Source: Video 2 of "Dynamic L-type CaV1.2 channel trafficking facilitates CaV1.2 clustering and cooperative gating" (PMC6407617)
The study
The authors express fluorescently tagged CaV1.2 channels in tsA-201 cells (a line derived from human embryonic kidney cells) and use live TIRF and spinning-disk confocal imaging, with drugs that depolymerise microtubules or actin, to examine how the channels are distributed and transported.

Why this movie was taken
It is part of the basic description, in a vehicle-treated cell without cytoskeletal drugs. The cell expresses CaV1.2 tagged with RFP (red) plus the accessory subunits α2δ and β3. FM 1-43 (green), a fluorescent membrane probe, is perfused into the bath during the recording, after about 10 time points according to the methods, and stays present afterwards. Single panel, two colours merged; z-stacks (0.5 µm steps) taken over time and shown as maximum intensity projections. The printed clock runs from 0.0 to 347.5 s over 140 frames, about 2.5 s apart. Room temperature. Scale bar 10 µm.

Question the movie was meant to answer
Where are the CaV1.2-containing structures, how do they behave over time, and what is their relation to the membrane dye once it is added?

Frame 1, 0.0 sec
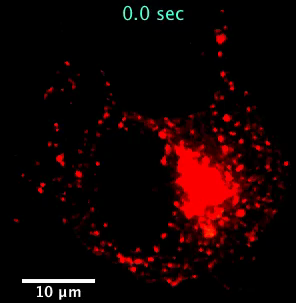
CaV1.2 is a large multi-pass channel made in the endoplasmic reticulum, where β subunits normally help it fold and leave, while α2δ supports its delivery to and stability at the surface. Vesicles then carry it through the Golgi to the plasma membrane, and endocytosis returns it to endosomes for recycling or degradation, largely along microtubules.

In this tsA-201 cell, most visible channel sits inside discrete compartments. The RFP tag marks a dense mass against one side of a dark oval, almost certainly the nucleus, plus many separate puncta through the cytoplasm and in a file along a thin process. The mass is probably Golgi, recycling endosomes or lysosomes clustered near the centrosome, though overexpressed channel held up in the ER could contribute; its saturated signal hides internal structure. No continuous rim of channel outlines the cell, so any surface pool is too dilute to see here. The projection collapses depth, so a punctum could lie at the membrane or deep inside.

FM 1-43 should help: it fluoresces in membrane it can reach from the bath and normally enters by endocytosis. Early overlap would suggest surface exposure, later overlap endocytic delivery. No dye staining is evident yet, and one frame cannot show movement.

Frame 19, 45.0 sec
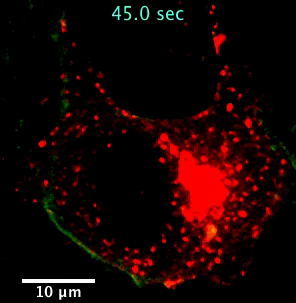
FM 1-43 has now reached the cell and is inserting into the outer leaflet of its plasma membrane, where it becomes fluorescent. Staining is first visible at 42.5 s as a thin line along one flank, and by 45 s it also forms patches along a process; its patchiness probably reflects incomplete loading. Most CaV1.2 puncta lie inside this margin without dye, as expected for internal compartments not yet reached by endocytosis. A few spots at the edge overlap it, but the projection cannot separate surface channel from vesicles just beneath.

A rounded body beside the perinuclear mass gives signal in both channels at 0 s and brightens in the dye channel before any dye arrives, so it cannot report dye uptake; it may be an autofluorescent lysosome.

Meanwhile the smaller puncta have rearranged, and some now lie farther out along the stained process. Motor-driven transport on microtubules is likely, though cell shape changes could contribute. The mass and several large puncta, including one in the opposite process, stay nearly in place, suggesting clustered or tethered compartments.

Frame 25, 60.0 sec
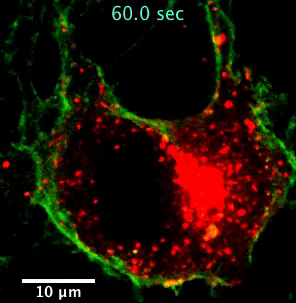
FM 1-43 is now filling the accessible plasma membrane: between 45 and 60 s the patchy staining joins into a nearly continuous outline along the flanks, processes and concave edge, and neighbouring membranes light up too. This fits dye partitioning into outer leaflets as its bath concentration rises.

Most CaV1.2 puncta and the perinuclear mass still show no obvious dye, supporting an internal location; only about one interior punctum in ten carries dye above its surroundings. The exceptions include the large, nearly stationary punctum in the right process and two small spots at the lower end of the mass, dye-positive by 50 to 60 s, as well as small spots inside the right-hand margin. They could be surface-connected membrane, compartments lying against stained membrane, or very early endocytic vesicles. The CaV1.2 patch along the lower margin was present before loading and now overlaps the dye, so it lies at or just beneath the surface.

A faint diffuse signal in the channel's band also rises through this cell as dye arrives but hardly in stained neighbours; it is unexplained and should not be read as channel movement.

One bright punctum on the left flank pauses until about 52.5 s, then appears to run about 5 µm outward in 5 s. That speed, near 1 µm/s, suggests kinesin-driven microtubule transport, while the mass stays anchored.

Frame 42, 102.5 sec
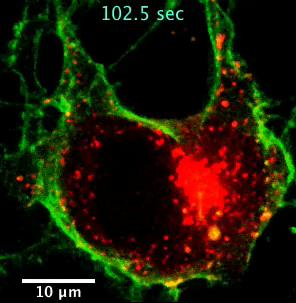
A large CaV1.2 compartment moves to the cell surface. It sits nearly still and dye-free between the perinuclear mass and the right-hand margin until about 80 s, then travels roughly 3 µm in 10 s, probably on microtubules, and stops at the margin by 90 s. A dye-positive spot was already there, so their overlap shows docking at or near stained membrane rather than dye uptake. The compartment stays compact and bright to 102.5 s, so it does not collapse into the membrane, although a brief fusion pore would be invisible.

FM 1-43 loading of the plasma membrane continues, and fine processes of this cell and its neighbours fill in. Most CaV1.2 puncta still carry no visible dye after about a minute; roughly a fifth of the interior ones do, so the internal pool begins to exchange unevenly.

Dye also starts to appear within the perinuclear mass. A thin line across its lower part is faint at 60 s, distinct by 65 to 70 s and persists, and a weak diffuse signal rises around the upper part from about 70 s. The mass gave almost no signal in the dye channel before, so RFP spill-over or dimming cannot explain this. The line could be a plasma membrane fold or a dye-filled tubule; the diffuse rise probably reflects the first endocytic vesicles arriving.

The mass stays anchored while its edges remodel, and small puncta now spread along the left process.

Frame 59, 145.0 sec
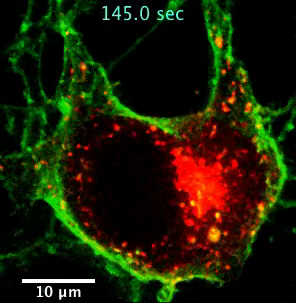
FM 1-43 is accumulating in internal CaV1.2 compartments, about 100 s after it first stained the surface. Within the perinuclear mass the diffuse dye signal around the thin line more than doubles from its level at 102.5 s, as expected if endocytic vesicles keep arriving. The large, nearly stationary punctum in the right process, already dye-positive, becomes more strongly mixed, several puncta at the base of that process look mixed too, and the small double-labelled spots beside the mass stand out more. RFP bleaching exaggerates such a shift but cannot add dye signal; dye-stained membrane above or below remains possible for puncta in the thin process. Most puncta away from the margin still lack clear dye.

CaV1.2 traffic continues: by 125 s several larger puncta have gathered at the base of the right process and keep rearranging, while a bright one appears in the left process by 145 s. The compartment that docked at the right margin stays close to it, double-labelled, which suggests tethering. The mass stays anchored as its outline changes, consistent with carriers joining or leaving it.

The right margin draws in by roughly 1 µm, and a dye-outlined, channel-poor bulge forms at the lower edge, probably a bleb or ruffle.

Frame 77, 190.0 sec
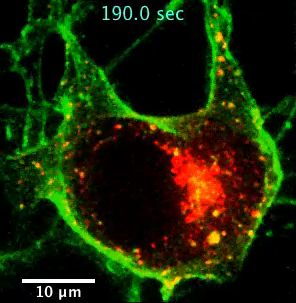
FM 1-43 delivery to the perinuclear CaV1.2 mass continues, and by now the change is conspicuous: its dye signal roughly doubles again between 145 and 190 s, and the core turns mixed around the earlier thin line, most clearly from 167.5 s. Because the channel signal there still looks saturated, RFP bleaching alone is a poor explanation. The spread weakens the case for a simple membrane fold, and suggests that endocytic vesicles or tubules are feeding a pericentrosomal recycling compartment, though stained membrane above or below remains possible.

Dye now exceeds its surroundings in about half of the interior channel puncta, up from about a quarter near 145 s. This fits dye-laden endosomes meeting or fusing with channel compartments, although RFP dimming exaggerates the shift for these smaller structures. The rounded body that was double-labelled from the start also looks brighter, but it had begun brightening before dye was added and is a poor reporter of uptake.

The CaV1.2 cluster at the base of the right process disperses, and several puncta line up farther out by 175 to 190 s, probably through outward microtubule transport. The lower bulge collapses into a compact protrusion, as a retracting bleb or ruffle would.

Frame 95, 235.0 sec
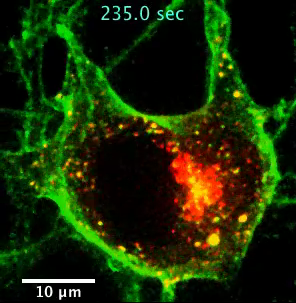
Endocytosed FM 1-43 is probably spreading through the endosomal network, including compartments that carry CaV1.2. The clearest case is the large CaV1.2 punctum that had docked at the right-hand margin: it moves about 2 µm inward by 235 s and takes strong dye signal with it. It was dye-free when it left the cytoplasm for the margin, so it acquired dye while at or near the surface, as a compartment exchanging membrane there would; full fusion is not shown.

The core of the perinuclear mass becomes more strongly double-labelled, most clearly from 212.5 s, and mixed puncta multiply around the nuclear edge. Small dye-rich, channel-poor puncta also stand out in the cytoplasm beside the mass by 227.5 to 235 s. RFP bleaching cannot create new dye signal there, so these are probably endosomes with little channel. The projection over the nucleus stays dark, which weakens the alternative of a broad stained membrane above or below the mass, though a local fold remains possible.

An elongated double-labelled structure above the mass, clearest at 212.5 to 215 s, breaks up into separate pieces by 217.5 to 222.5 s, and a dye-rich piece shifts toward the concave edge. It may be a fragmenting tubular endosome or carriers passing one another.

In the right process the outer file of puncta thins and mixed puncta lie nearer the base, so net traffic there no longer looks simply outward.

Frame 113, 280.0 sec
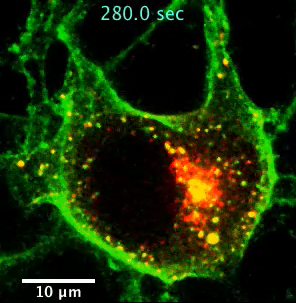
Endocytosed FM 1-43 is probably accumulating in a central sorting or recycling compartment within the perinuclear CaV1.2 mass. The double-labelled core grows from a patchy streak into a compact region by 265 to 280 s; its even look is partly the dye signal reaching the display ceiling. The surface outline and the dimmer neighbouring processes brighten little, so surface loading seems near steady state while internal delivery continues. The surrounding channel-rich lobes acquire dye at roughly half the core's level. This suggests the mass contains more than one compartment, perhaps pericentrosomal endosomes among Golgi or other slowly exchanging membranes. RFP bleaching alone should not spare those lobes.

Channel puncta at the mass's upper tip, beside the nucleus, become mixed by about 242.5 to 257.5 s and stay there, as expected if endosomes there receive dye or dye-laden carriers arrive. Small dye-rich puncta also persist between the mass and the right margin.

The large CaV1.2 punctum that had moved inward at the lower right now returns about 1 µm toward the margin, still carrying dye, so its earlier shift was not committed inward transport. Fusion with the surface is not evident.

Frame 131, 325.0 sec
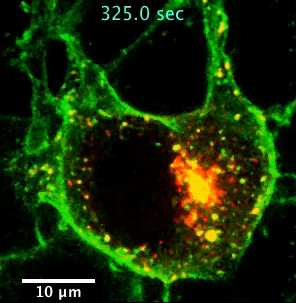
Endocytosed FM 1-43 is probably still accumulating in the perinuclear CaV1.2 compartment: the double-labelled core enlarges, especially by 310 to 325 s, and reaches toward the upper lobes. The outer lobes stay channel-dominant but keep gaining dye, so the difference between them and the core may partly reflect slower filling as well as separate compartments.

Several channel-rich puncta along the nuclear side opposite the mass remain nearly dye-free, and one stays almost fixed from about 302.5 s. These may be compartments outside the active endocytic route, or tethered ones. Small dye-bearing puncta persist and rearrange in the flat left region without a clear rise in number, probably endosomes, although surface folds could contribute.

In the right process, mixed puncta reoccupy the outer stretch by 302.5 s while others stay near the base. Dye-bearing channel compartments therefore still move there, probably on microtubules.

Dye-lined, channel-poor protrusions also remodel at the left: a rounded outline sharpens and fine strands appear below, probably a ruffle or bleb and filopodia, possibly from neighbouring cells.

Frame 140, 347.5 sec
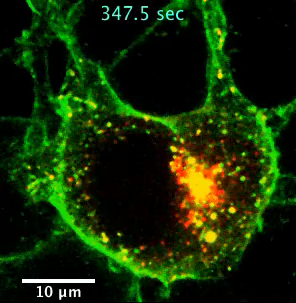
The large CaV1.2 punctum at the lower right leaves the surface region as the recording ends: from about 330 s it moves roughly 3 µm inward while the nearby margin stays put, still carrying strong dye. This second excursion goes farther from the margin than the first, as expected for an endocytic compartment being carried inward, although the movie stops before showing whether it stays.

Endocytosed FM 1-43 is probably still entering CaV1.2 compartments. The core of the perinuclear mass enlarges little, but mixed puncta become more evident in its lower lobe, and its remaining rim stays channel-rich. This favours slow filling for part of the rim.

At the base of the left process, short double-labelled bodies align by 330 to 332.5 s and join into a strand with a channel-rich end by 335 to 340 s. By 345 s that link is gone and a new strand reaches toward the left margin. A tubular endosome stretched or pulled along microtubules would do this, though separate carriers passing one another or a membrane fold could look similar.

Beside the far nuclear edge, dye-bearing puncta now mingle with the channel puncta, yet the nearly fixed one stays channel-rich, so exchange remains selective. Overall, most visible CaV1.2 remains internal, and a growing share appears connected to endocytic traffic within about five minutes.

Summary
Most visible CaV1.2 sits in membrane compartments: an anchored perinuclear mass, probably clustered endosomes and perhaps Golgi, and scattered puncta. Some puncta move, including one apparent outward run of about 5 µm in 5 s near 55 s, which fits microtubule motors, whereas others stay nearly fixed.

FM 1-43 is first visible on the plasma membrane at 42.5 s and outlines the cell almost continuously by 60 s, while most channel puncta remain free of visible dye. Endocytosis then probably carries dye inward, gradually rather than after a fixed delay. Dye within the perinuclear mass is detectable by about 65 to 75 s, climbs throughout, and becomes conspicuous by 167.5 to 190 s. The share of interior puncta with dye above their surroundings is about a tenth at 60 s, a fifth near 100 s, half by 165 to 190 s and about seven tenths at the end, when chance overlap accounts for perhaps a fifth. Part of the mass's rim stays channel-rich.

One large compartment moves about 3 µm to the margin between 80 and 90 s, stays there, and later makes inward excursions at about 235 and 330 to 347.5 s. It was dye-free before docking and strongly dye-positive when away from the margin afterwards.

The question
The movie answers it partly. Location is clear: at 0 and 60 s CaV1.2 is mainly in internal puncta and a perinuclear mass, with only a few overlaps at the surface. Behaviour is fairly clear: the mass stays anchored and remodels while puncta shift, pause or occasionally run. The dye relation is clear in time: little internal overlap at 60 s and a steady rise afterwards, consistent with channel compartments receiving endocytosed membrane. Spill-over between channels looks small: the mass gave almost no dye-channel signal before dye, and stained neighbouring processes give little channel signal. RFP dimming exaggerates the shift but cannot add dye. Projection and saturated signals still limit proof of true colocalisation. The movie does not show whether channels themselves were endocytosed, or any fusion with the surface. In HL-1 cardiac cells, surface CaV1.2 is internalised with a time constant of about 7.5 min and recycles through a Rab11a compartment (PMC6135870), so such traffic is plausible here.

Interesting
1. The core of the perinuclear mass fills with dye ahead of its channel-rich rim (190 to 347.5 s). A recycling compartment may sit among Golgi or slower endosomes. I am moderately sure of the pattern and less sure of the identities. Rab11, transferrin receptor and Golgi markers in single optical sections, with dynamin inhibition, would test this.

2. The large compartment that docks at 90 s acquires dye while at or near the margin and then carries it inward. It may exchange membrane directly with the surface or collect endocytic vesicles there. My confidence is moderate for the sequence and low for the mechanism. TIRF with a pH-sensitive extracellular tag on the channel would reveal any opening to the surface.

3. A CaV1.2 patch at the lower margin exists before dye, overlaps it at 60 s, and mixed signal remains there at 190 s within a protrusion. It could be a stable surface cluster or docked vesicles. My confidence is low to moderate. An extracellular epitope tag labelled on living cells, plus TIRF, would distinguish them.

